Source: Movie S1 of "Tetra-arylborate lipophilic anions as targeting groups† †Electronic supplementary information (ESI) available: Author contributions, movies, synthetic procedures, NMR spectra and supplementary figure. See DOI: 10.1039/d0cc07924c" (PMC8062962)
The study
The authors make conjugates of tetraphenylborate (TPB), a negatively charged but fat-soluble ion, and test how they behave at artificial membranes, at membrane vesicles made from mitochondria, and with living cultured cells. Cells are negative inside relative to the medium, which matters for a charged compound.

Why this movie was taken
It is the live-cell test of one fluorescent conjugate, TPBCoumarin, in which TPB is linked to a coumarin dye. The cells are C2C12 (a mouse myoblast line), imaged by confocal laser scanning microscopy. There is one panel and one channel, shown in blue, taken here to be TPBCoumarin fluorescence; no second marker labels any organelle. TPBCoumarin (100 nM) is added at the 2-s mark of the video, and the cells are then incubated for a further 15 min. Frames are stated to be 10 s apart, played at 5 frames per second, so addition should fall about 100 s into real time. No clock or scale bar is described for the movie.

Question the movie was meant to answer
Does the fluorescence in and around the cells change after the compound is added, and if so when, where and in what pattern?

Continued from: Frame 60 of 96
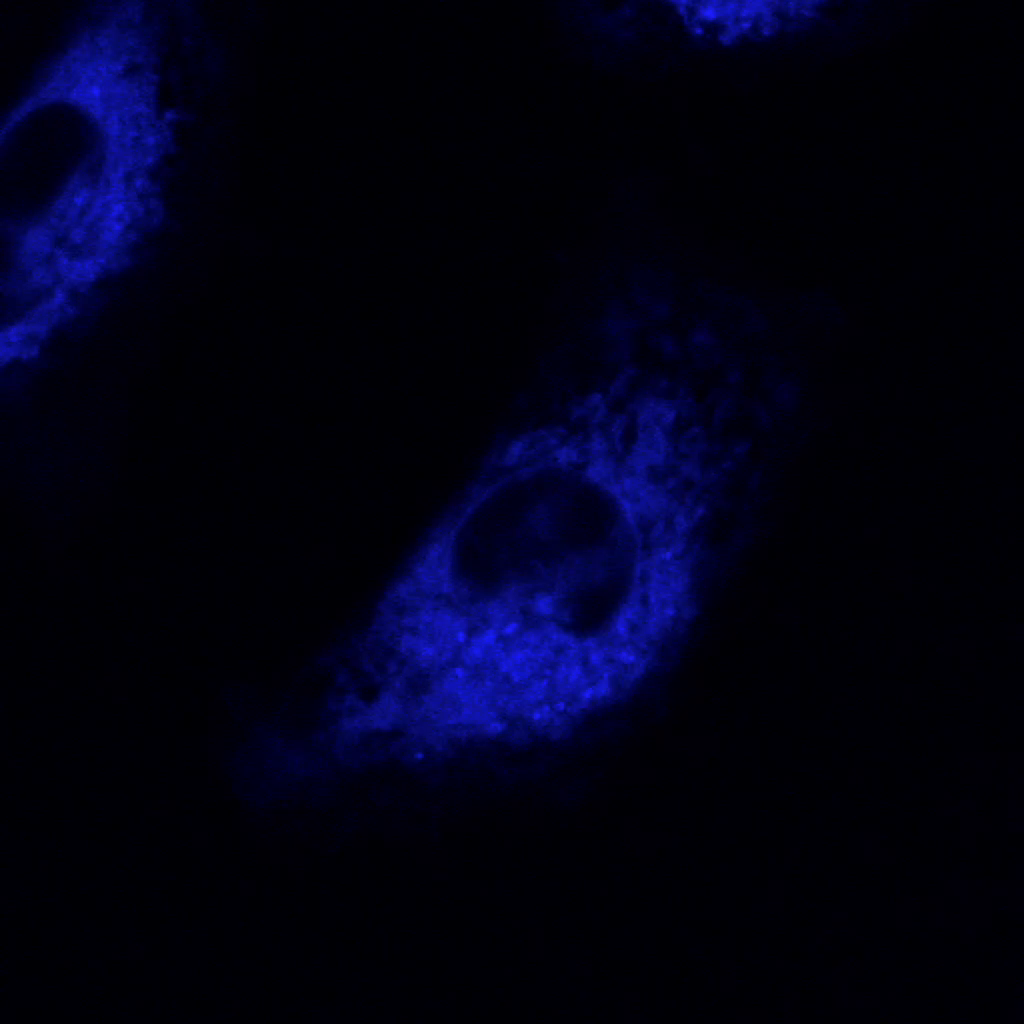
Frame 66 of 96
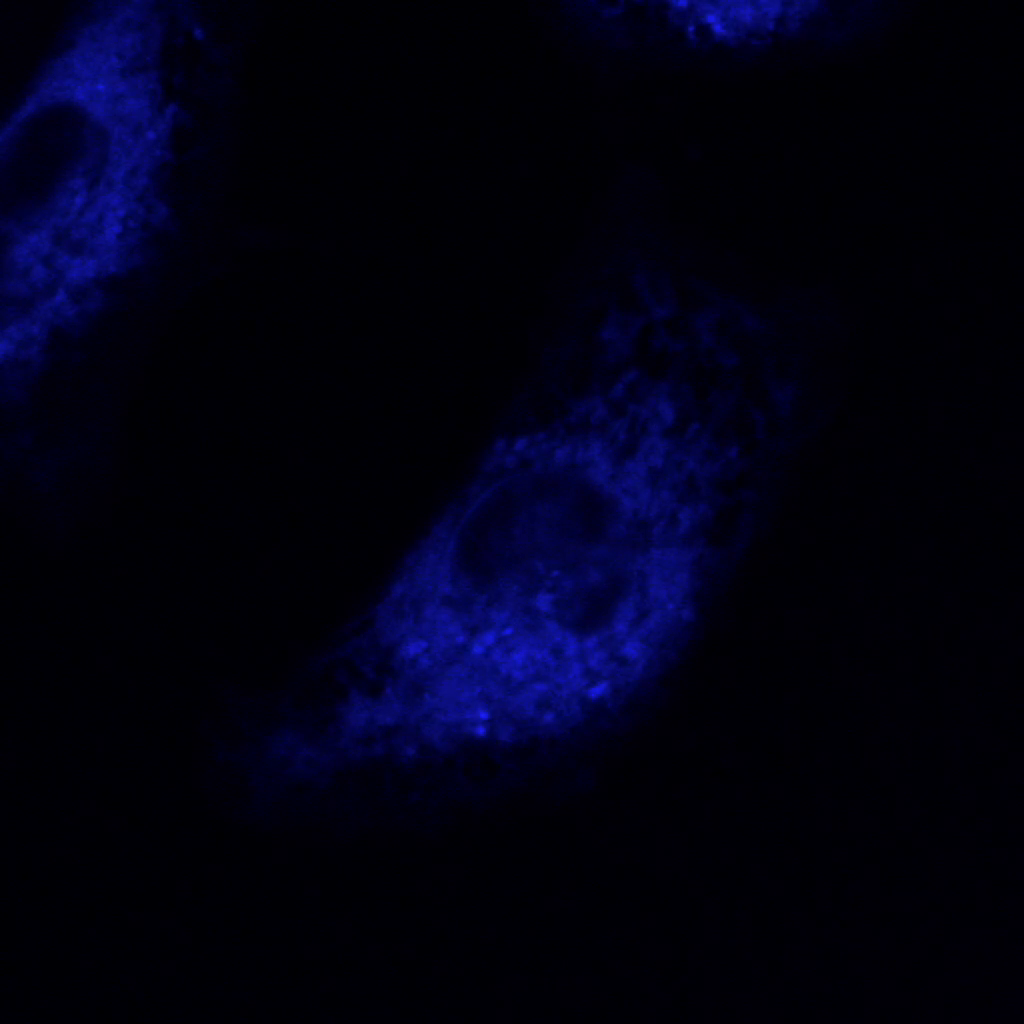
The C2C12 cells lose TPBCoumarin fluorescence over this minute, to about 9 min 10 s after the stated addition. Perinuclear cytoplasm in the central cell falls by about a fifth, and the edge cell, the third cell and the central cell's thin extension each fall by about a sixth. Focus does drift toward the cell base, as haze spreads back over the nuclei, but that should brighten the thin extension rather than dim it. A fall in every region therefore points to real loss of signal. Photobleaching by repeated scanning, dye leaving the cells, or quenching could each cause it. The haze outside is already only about a third of what it was at a similar depth before the peak, so too little dye may remain outside to replace what fades.

The near-basal section separates the labelled membranes better: short strands and dark gaps replace the smoother cytoplasm above the central nucleus, adding modest support for mitochondria. The envelope line fades and haze spreads across the nucleus, with tiny spots near its indentation, probably from organelles beneath it rather than dye entering nucleoplasm.

Granules near the cell's lower flank regroup into a bright pair and a short cluster. They are probably endosomes or lysosomes, but no stream from the cell edge indicates fresh endocytic delivery. Still no plasma-membrane rim forms.

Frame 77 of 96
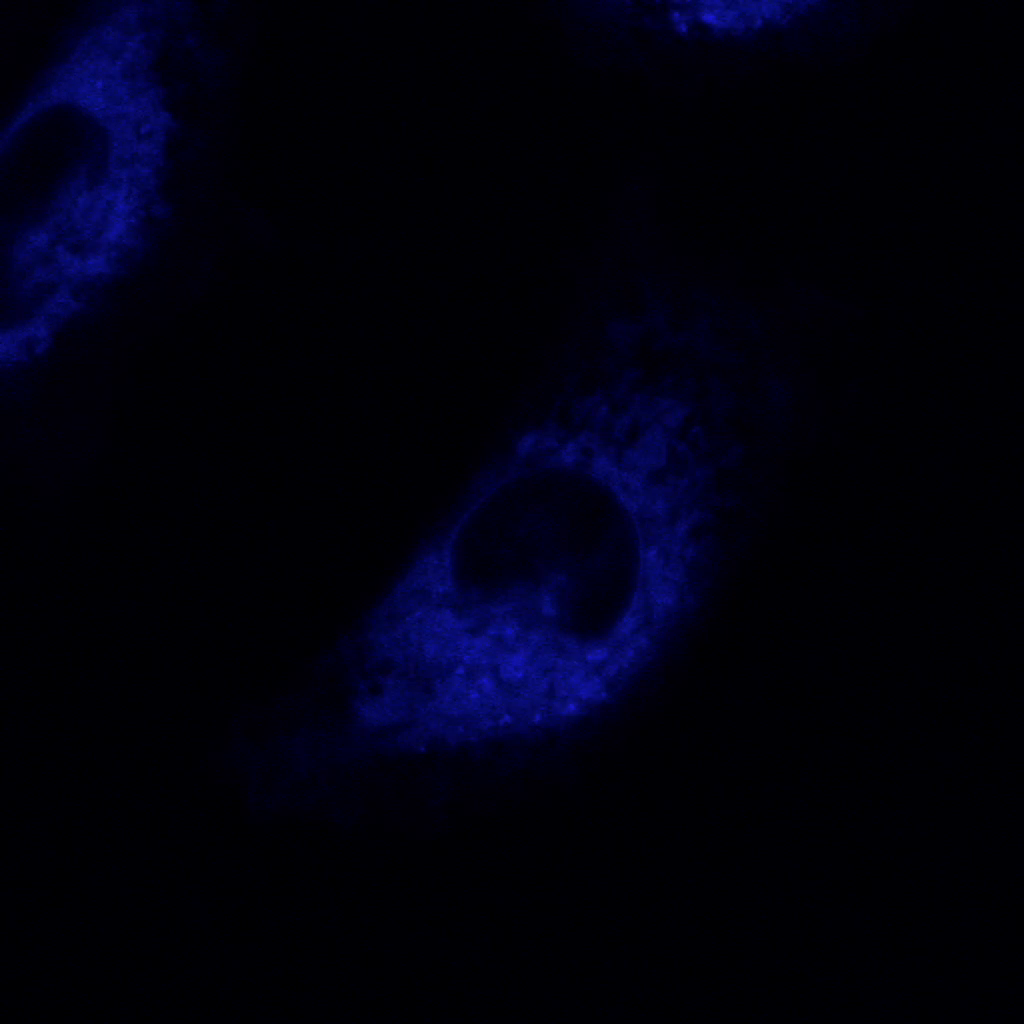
The C2C12 cells keep TPBCoumarin in the same internal membranes about 11 min after the stated addition, but its fluorescence goes on falling. The central cell's perinuclear cytoplasm and thin extension and the edge cell each lose roughly a further sixth to a fifth, with the decline slowing toward the end. After a brief further drop toward the base, focus rises in steps to mid-nucleus. Earlier rises of this kind kept or brightened the perinuclear cytoplasm, yet at this depth all three regions are now about a third dimmer than at a similar section near 8 min. Focus therefore cannot explain the loss. Bleaching or dye leaving the cells could, and the shared decline gives no sign of one organelle emptying into another.

This section shows a single kidney-shaped nucleus with a labelled envelope around most of its outline and an interior nearly as dark as the medium. The band that seemed to divide it is gone, confirming that it lay outside this plane. Cytoplasm fills the notch, with dense mottled label beyond it that fits crowded mitochondria and reticulum, perhaps with Golgi. The bright flank pair drops out, probably by leaving focus. A bright clump passes through the medium between the edge and third cells without touching either, perhaps aggregated compound or debris. Still no plasma-membrane rim appears.

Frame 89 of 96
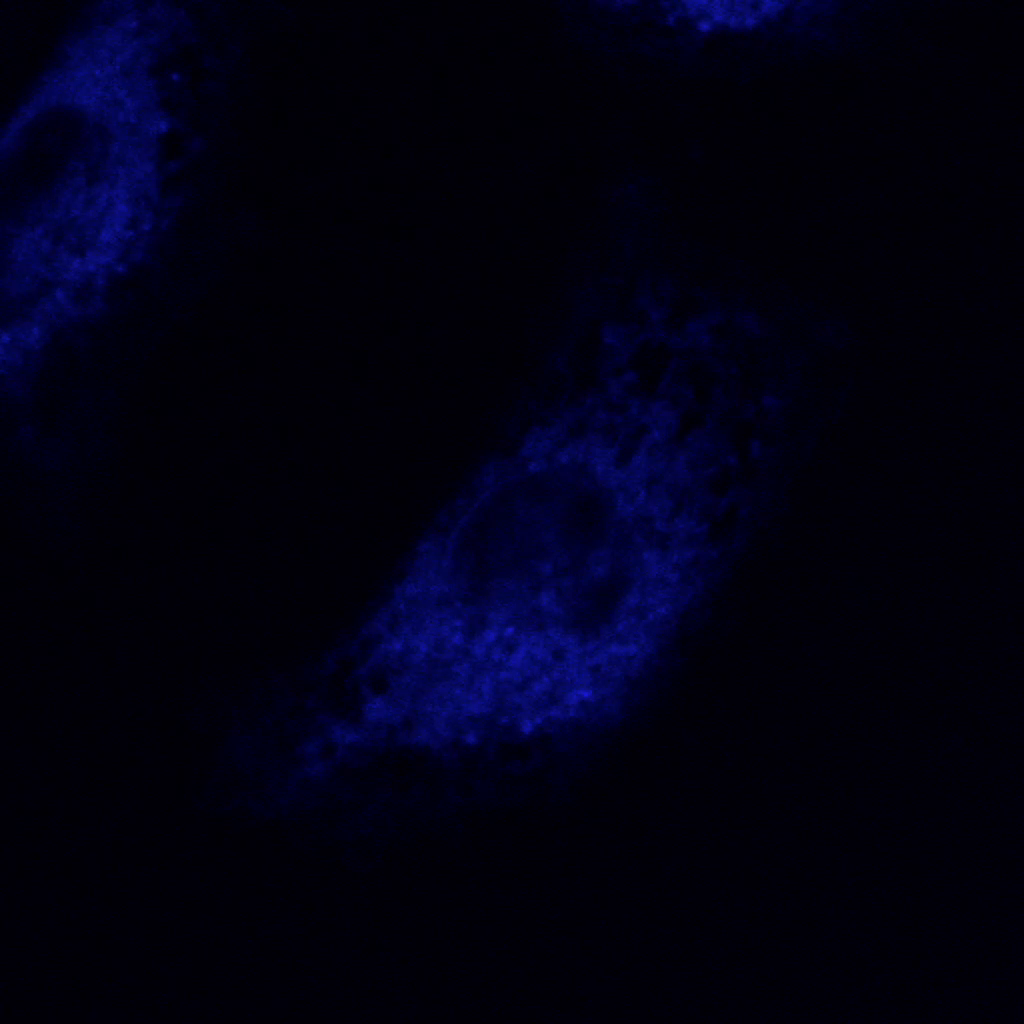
The C2C12 cells still hold TPBCoumarin in their internal membranes about 13 min after the stated addition, and their loss of signal has nearly stopped. The interval begins at mid-nucleus, where three regions in two cells are each about 30% dimmer than in the equally deep section at 8 min. Focus then drops toward the cell base and largely settles. There, cytoplasm and extension lose only a few per cent over the last 80 s. A fall that levels off could mean that fading is now balanced by fresh binding, or that an easily lost or easily bleached fraction has gone and a steadier one remains. Haze outside rises as focus keeps sinking, while the cells gain nothing with it.

Haze and the band return across the kidney-shaped nucleus, again fitting labelled organelles beneath it. The peripheral cytoplasm of the central and edge cells contains sharply dark gaps, some rounded, among labelled strands. They could be organelle-free cytosol or the lumens of unlabelled vacuoles; either way, dye stays with membranes rather than filling the cell's water. Granules along the central cell's flank change only locally, and the plasma membrane still forms no rim.

Bright clumps drift through the medium toward the edge cell and vanish before visibly reaching it, so they give no evidence of particle uptake.

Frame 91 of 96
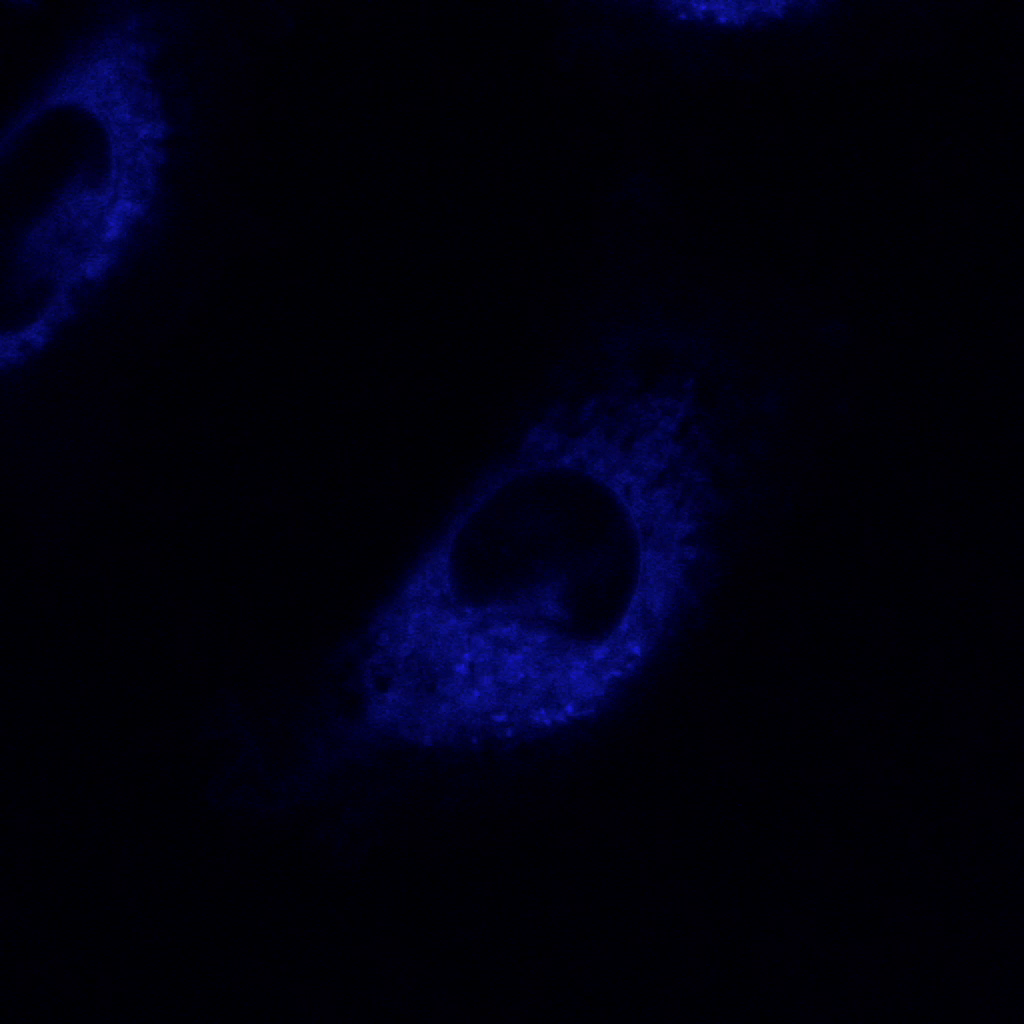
The C2C12 cells keep TPBCoumarin bound to their internal membranes about 13 min 20 s after the stated addition, with the nuclear interior again almost free of dye. Little changes for the first 10 s. In the next 10 s both nuclei turn sharply dark as the thin extensions fade and the haze outside drops by a third, because focus jumps from the cell base to mid-nucleus. The jump allows a fair comparison: perinuclear cytoplasm, edge cell and extension are all within about 5% of the equally deep section nearly 2 min earlier, but about a third below the one at 8 min. The loss of signal has therefore levelled off, with no renewed loading.

This section again clears the haze from the central nucleus and resolves its envelope, with a tongue of labelled cytoplasm in the notch. In the edge cell, label also lies between two dark areas, perhaps cytoplasm in a nuclear fold.

Most basal gaps disappear, but a rounded one nearly 2 µm across in the central cell's lower cytoplasm remains in both planes. It could be an unlabelled vacuole, or a lipid droplet whose neutral core excludes the charged dye. Still no plasma-membrane rim appears.

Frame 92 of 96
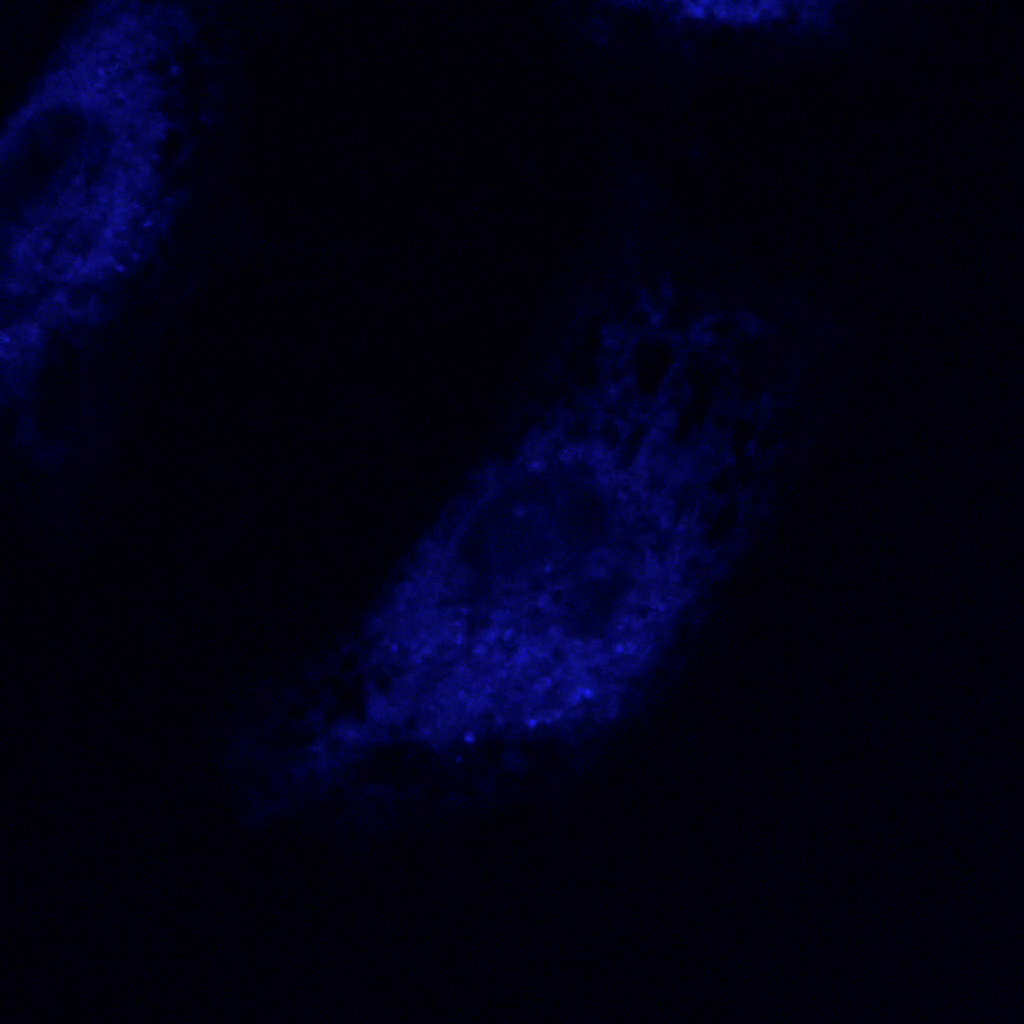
The C2C12 cells keep TPBCoumarin on the same internal membranes about 13 min 30 s after the stated addition, with no sign that it has entered the nucleus. Within 10 s both nuclear interiors haze over while label reappears in the central cell's thin extensions and the third cell's margin widens. Such a coordinated reversal is best explained by focus falling back toward the cell base, not by dye redistribution, and it hides any small uptake or loss.

Small spots and mottling now lie across the central nucleus, probably endosomes, lysosomes and other organelles beneath it. In the extension, labelled strands separate rounded and elongated dark gaps, again placing dye on membranes rather than throughout the cytosol. Strands there partly join, so reticulum may contribute alongside mitochondria. The dark spot in the lower cytoplasm remains in place but less distinct among neighbouring gaps, leaving vacuole or lipid droplet undecided. No plasma-membrane rim appears.

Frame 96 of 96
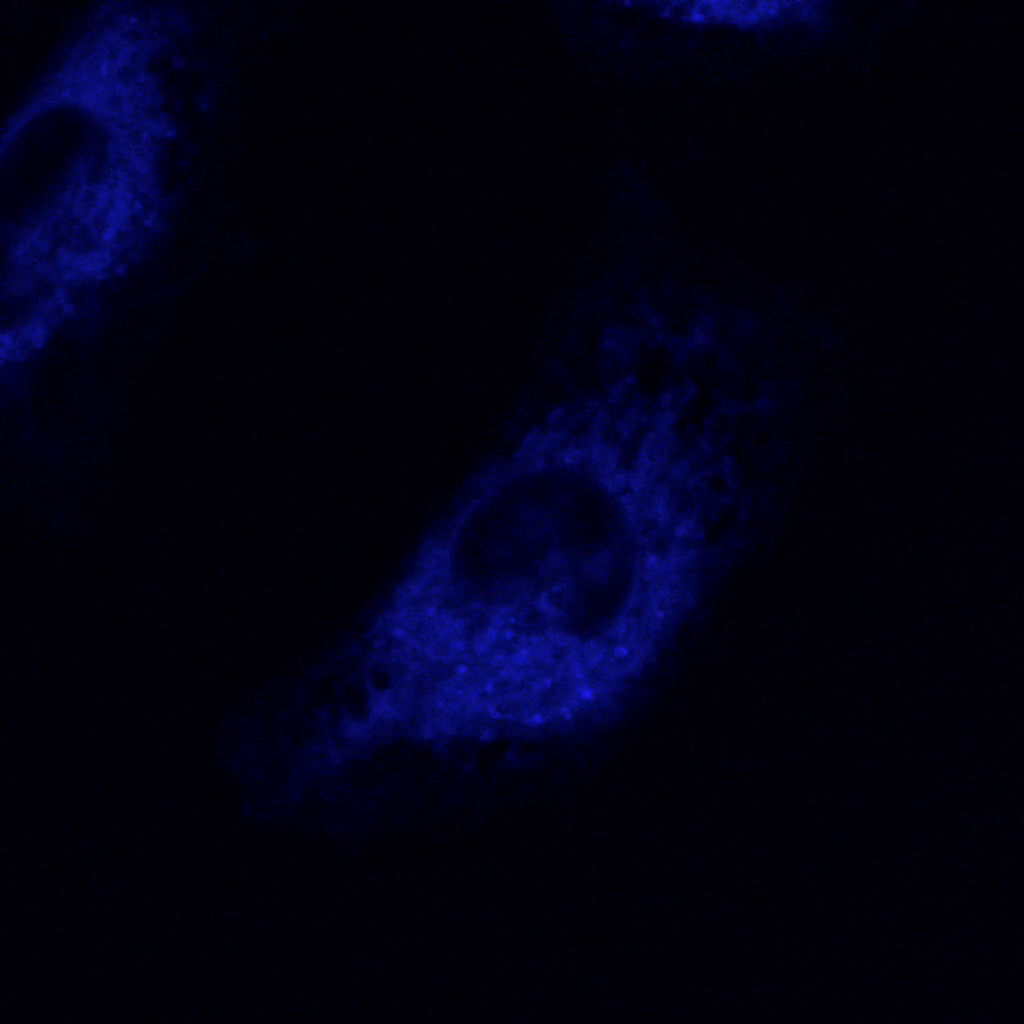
The C2C12 cells end the movie with TPBCoumarin held on internal membranes, about 14 min 10 s after the stated addition. The pattern stays basal for 20 s. Both nuclei then clear within 10 s as the thin extensions fade, and faint patches partly return over the central nucleus in the last 10 s. Focus rising toward mid-nucleus and slipping back explains this better than dye moving. Perinuclear brightness rises slightly with it, only to about the level seen at a similar depth 2 min earlier, so there is no clear further loading.

The envelope again traces the central nucleus, and a small curved labelled structure sits in its notch, perhaps Golgi or a reticulum fold. The round dark spot in the lower cytoplasm stays crisp through the focal change and has now kept its place for about 4 min, so it has real depth; vacuole or lipid droplet remains undecided.

Overall, the anion entered over minutes despite the opposing voltage, probably because membrane binding outweighs exclusion. Its signal peaked near 7 min, fell by about a third and then held. Whether dye bleached or left is unresolved. Rods suggest mitochondria and the envelope suggests reticulum, but without markers or voltage manipulation neither their shares nor the effect of potential can be measured.

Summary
C2C12 cells keep their cytosol negative, and their mitochondrial matrix more negative still, so voltage should push TPBCoumarin out of both. Its greasy, charge-spreading TPB group probably overcomes this by binding membranes. At the start the cells show only faint haze and granules, probably autofluorescence. After the stated addition at about 100 s, haze appears outside by 50 s and the cytoplasm brightens tentatively by 70 s and clearly by 3 min. Loading then continues fairly steadily to a peak near 7 min: signal gathers around the nucleus, on rods and threads about 2 to 6 µm long in the central cell's thin extension, and at granules. Near the peak a faint line traces the nuclear envelope. From about 8 to 11 min the fluorescence of all three cells falls. At matched depth the central and edge cells end about a third lower, and the signal then holds nearly level to the end. Repeated focus shifts change the view between basal cytoplasm and mid-nucleus but do not explain this loss. Throughout, the nuclear interior holds little dye and no plasma-membrane rim forms.

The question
Fluorescence does change after addition, and the movie answers this clearly for timing and broad location but only partly for pattern. Frame 1 is nearly dark; the rise is suspected at frame 18, clear by frame 29 and greatest around frames 53–55. It then declines to about frame 80. Mid-nuclear frames 59, 80 and 91 show the same depth: frame 80 is about 30% below frame 59 in three regions of two cells, and frame 91 is within about 5% of frame 80. The distribution keeps its form: bright perinuclear cytoplasm, a dark nuclear interior, dim medium and no rim. Frames 47–49 show the rods best, and frames 54–59 the envelope. Mitochondria, reticulum and endosomes or lysosomes remain probable identities without markers. Bleaching, dye leaving and quenching cannot be separated, and no vehicle control or voltage manipulation is shown. Times rest on the stated 10 s interval, because this movie shows no clock.

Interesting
1. Rod-like organelles label despite the expected exclusion from mitochondria. The anion may sit in mitochondrial membranes rather than the matrix. Moderately sure they are mitochondria. A far-red mitochondrial marker would test identity; depolarising with FCCP while tracking TMRM would show whether voltage limits binding. The paper's companion movie of a BODIPY conjugate shows mostly round spots instead, so the attached dye probably influences where TPB goes.

2. Uptake peaks and then reverses in all three cells, while haze outside at a similar depth falls to about a third by frame 66. The cells and culture surface may deplete so dilute a dye, leaving bleaching or loss unopposed. Confident in the fall, unsure of its cause. Bleach rates of membrane probes can vary severalfold within cells [PMC6271172], so sparse against frequent imaging of matched cells would separate bleaching from dye leaving. The BODIPY movie also rises, falls by about a third and levels off.

3. The plasma membrane never forms a bright rim, even during early loading. Dye may cross it quickly and collect on the much larger internal membrane area, or favour internal lipids. Confident that no dominant rim appears, unsure why. A plasma-membrane marker with faster, focus-stabilised imaging would measure it, and cooling or endocytosis inhibitors would test for vesicular entry.

4. Round dark spots sit in labelled cytoplasm, and one nearly 2 µm across in the central cell's lower cytoplasm lasts through focal changes (frames 72–96). They may be vacuoles, or lipid droplets whose neutral core excludes a charged dye. Confident that this one has depth, unsure of its identity. A neutral-lipid stain and a fluid-phase dextran would separate these possibilities.

